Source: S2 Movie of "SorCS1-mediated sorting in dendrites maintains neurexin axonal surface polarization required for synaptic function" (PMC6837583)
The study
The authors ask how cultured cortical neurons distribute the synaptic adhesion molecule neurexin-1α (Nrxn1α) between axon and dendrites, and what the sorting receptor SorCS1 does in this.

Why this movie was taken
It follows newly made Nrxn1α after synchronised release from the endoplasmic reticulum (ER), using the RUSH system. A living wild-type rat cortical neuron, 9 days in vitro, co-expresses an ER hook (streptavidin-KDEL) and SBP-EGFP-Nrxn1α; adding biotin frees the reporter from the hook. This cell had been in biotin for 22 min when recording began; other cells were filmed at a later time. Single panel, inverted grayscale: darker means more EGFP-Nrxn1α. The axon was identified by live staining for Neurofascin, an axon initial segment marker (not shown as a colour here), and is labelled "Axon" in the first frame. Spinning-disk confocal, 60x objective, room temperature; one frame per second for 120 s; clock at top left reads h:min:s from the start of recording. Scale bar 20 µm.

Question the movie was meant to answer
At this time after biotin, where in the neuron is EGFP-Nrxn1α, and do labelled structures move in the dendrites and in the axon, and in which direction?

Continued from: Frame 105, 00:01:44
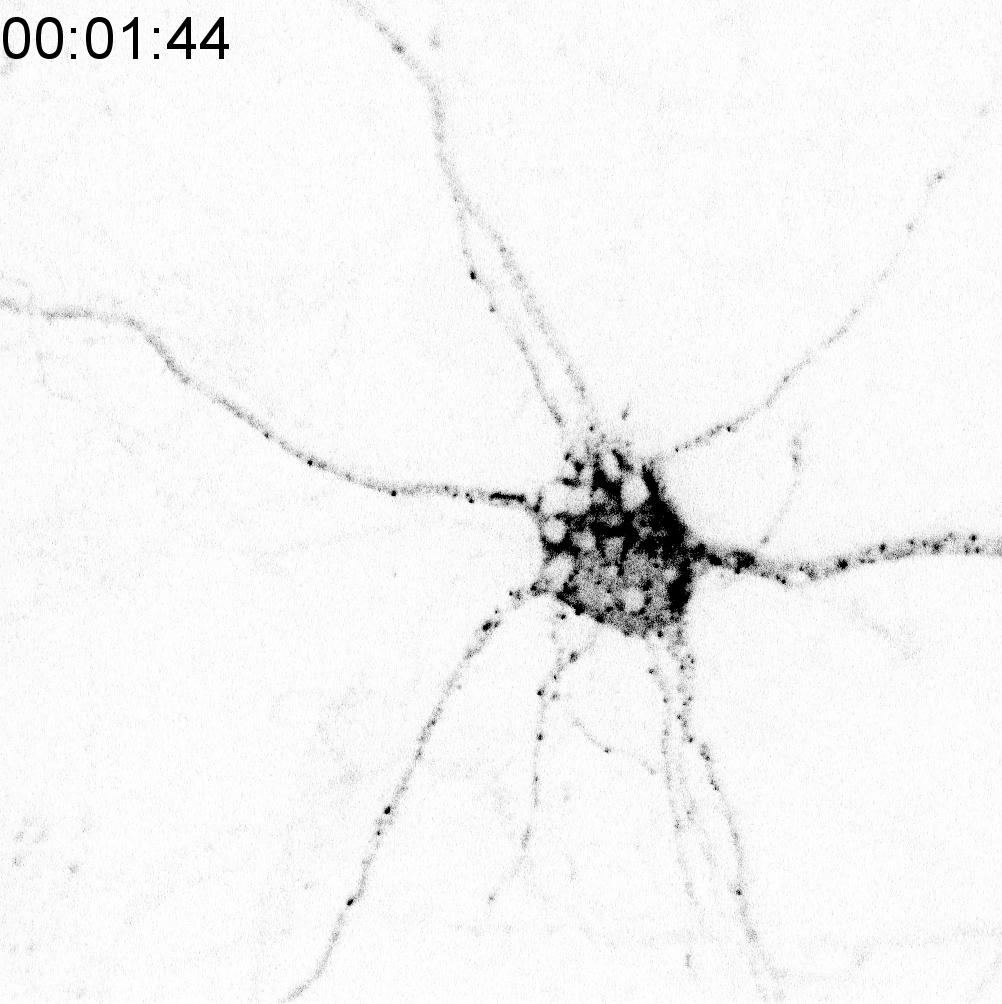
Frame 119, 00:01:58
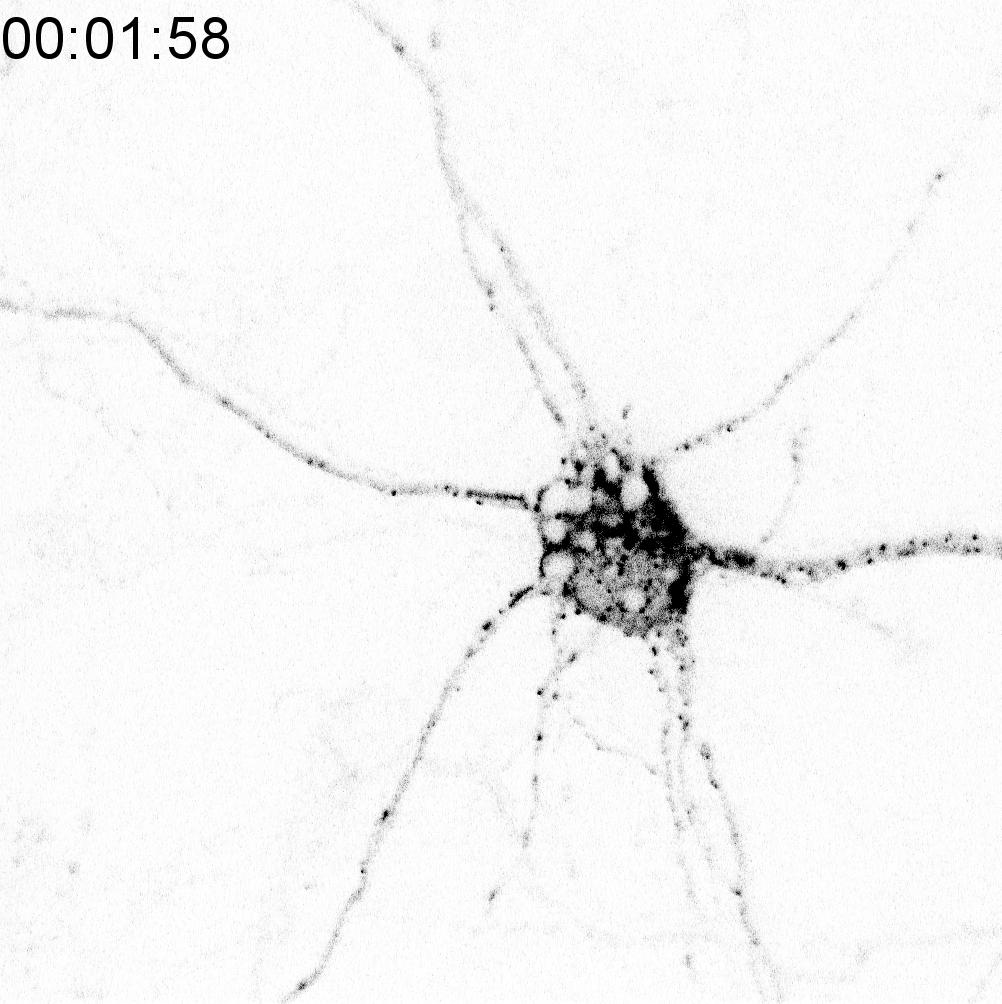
Neurexin-1α carriers are still moving both ways as the recording nears its end. In the descending dendrite, the dense distal punctum runs outward through almost the whole interval, and a punctum parked at the mid-shaft site leaves outward too, then parks again. In the outermost dendrite below the thick one, a faint punctum instead comes soma-ward from the distal end, as do fainter bodies in the long dendrite. Reporter at the base of the descending dendrite forms a dense streak, and the elongated cluster in the long dendrite also extends outward. These could be tubular carriers or tightly queued vesicles at the dendrite entrances.

In the punctate paired neurite near the label, the elongated spot starts toward the soma midway through the interval, spreads along the shaft and loses most of its signal near another punctum. It may have split, left focus or fused with the surface; EGFP cannot tell which. In the thin neurite beyond the label, a soma-ward run finishes close to the cell body.

The soma is about a fifth dimmer than at the start, no more than stationary objects outside the cell, so bleaching hides any real depletion. No run appears in the smooth neurite, the likeliest axon. This fits dendritic delivery first, though the axon's identity is inferred, and this wild-type cell alone cannot test SorCS1's role.

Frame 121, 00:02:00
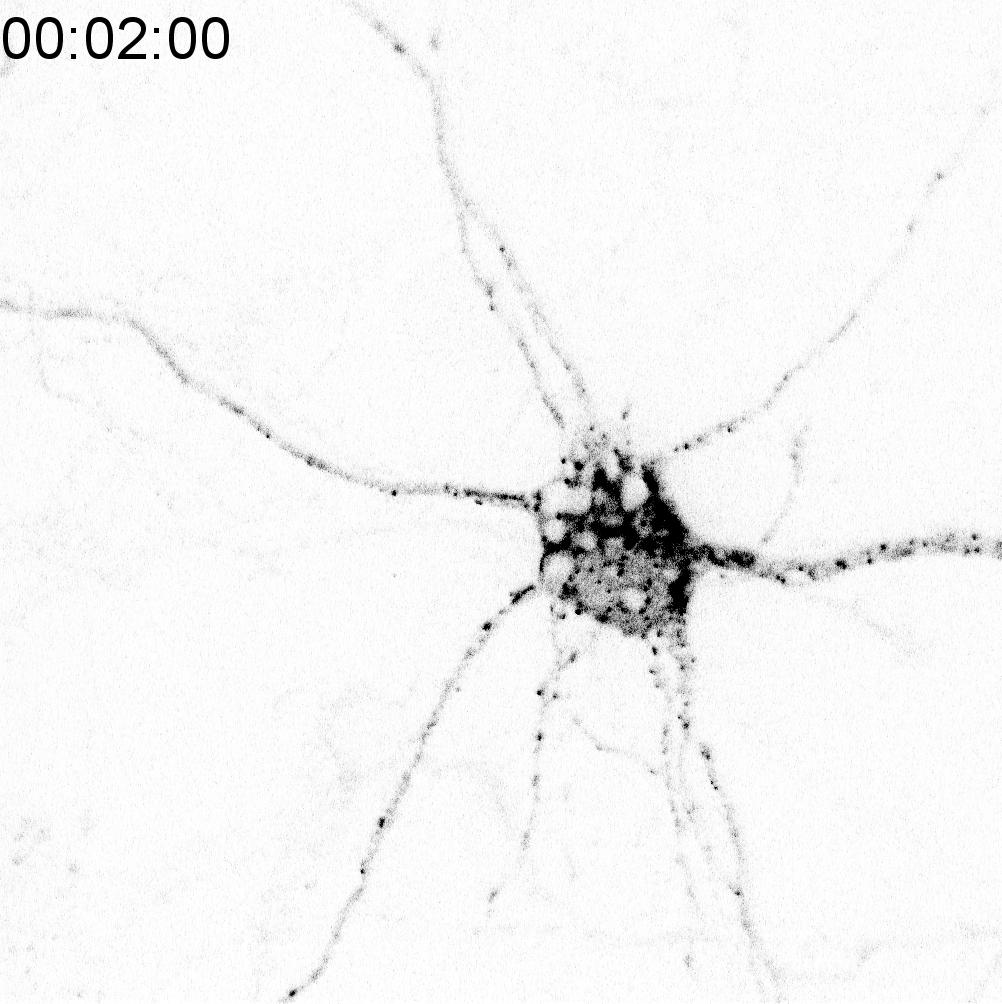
Anterograde transport continues in the descending dendrite, where two neurexin-1α carriers move outward together. The carrier followed outward over the previous interval steps farther toward the end of the visible shaft in both successive seconds, and a second, which had parked mid-shaft after coming back toward the soma, now also moves out. A punctum between them stays parked. That fixed neighbour argues against shaft drift and favours motors pulling individual carriers. The second carrier has reversed direction after a pause, so parking in this dendrite is not the end of a carrier's route.

In the long dendrite, a faint mid-shaft punctum shifts toward the soma past stationary neighbours, so traffic remains bidirectional across the cell. Reporter persists in dense streaks at both dendrite bases, still compatible with tubules or queued vesicles.

The main puncta in the paired neurites near the label hold position, including those in the smooth neurite that is probably the axon. Two seconds is too brief to alter the conclusion: the moving carriers are dendritic and bidirectional, with no run seen into the likely axon.

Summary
Neurons make neurexin-1α largely in the soma, export it through the Golgi and ship it in carriers that motors haul along microtubules. Biotin released this reporter from its ER hook 22 min before recording. At 00:00:00 dense signal remained in the soma, with puncta in the thick dendrite and most thinner neurites. Carriers then ran and paused, passing parked puncta. A carrier ran soma-ward in the long dendrite during the first 25 s, and at 00:00:25 another left the soma along the same shaft. The thick dendrite repeatedly sent carriers outward. In the descending dendrite, one carrier came in from the distal end at 00:00:45, paused, resumed at about 00:01:00 and met an outward-moving one at about 00:01:34; they then separated in opposite directions. Outward steps continued to 00:02:00. In the punctate paired neurite near the label, the clear long runs went soma-ward (00:00:12–00:00:30 and 00:01:19–00:01:54). The soma dimmed by about a fifth, but objects outside the cell dimmed by about 30%, so bleaching can explain this and the movie shows no depletion by export. Mixed directions fit the mixed microtubule polarity of mammalian dendrites [PMC5746200], but motors were not imaged. The printed scale bar would make this soma about 60 µm across, implausibly large, so I give no absolute speeds.

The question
Largely answered. At 22–24 min after biotin, EGFP-Nrxn1α is mainly in the soma and in puncta along dendrites. Dendritic carriers move in both directions, with long pauses and occasional reversals; many runs are continuous from second to second. For the axon, the label rests against the smooth member of the paired neurites, whose few puncta stay put throughout. By contrast, in a sibling cell filmed 1 h 55 min after biotin, the labelled axon carries many outward runs, so such traffic would be recognisable. This supports dendritic delivery before axonal entry. The limit is that Neurofascin is not shown: a faint outward run (00:00:36–00:00:54) occurs in a thin neurite beyond the label, and would count as axonal if that were the axon. SorCS1's role is not tested here; in other work SorCS1 loss missorts neurexin-1β to dendrites [PMC9880023].

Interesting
1. Some puncta hold the same sites throughout, including one far along the outermost dendrite below the thick one. A sibling cell shows dendritic puncta before biotin, and another with no biotin stated shows puncta that stay still for 30 s, so some may predate release. They could be ER-associated sites, endosomes or docked carriers; Golgi outposts are less likely, since most dendrites lack Golgi markers [PMC5624785]. Their persistence is fairly certain, their identity unknown. Co-imaging ER exit-site, Rab11 and Golgi markers would distinguish these.

2. Moving carriers meet and mobilise parked ones. At about 00:01:37–00:01:43 a soma-ward carrier joins a parked punctum and both leave together. They might fuse, or share motors. Confidence is high for the joint departure and low for the mechanism; two-colour labelling of successive cohorts or super-resolution imaging could separate the two.

3. Reporter forms streaks at the bases of the long dendrite (already elongated at 00:00:00) and the descending one (by 00:01:58). These could be tubular carriers or queued vesicles at a dendritic entry checkpoint. Confidence is moderate for the streaks and low for a checkpoint. Super-resolution imaging and local photobleaching of EGFP could separate the two.

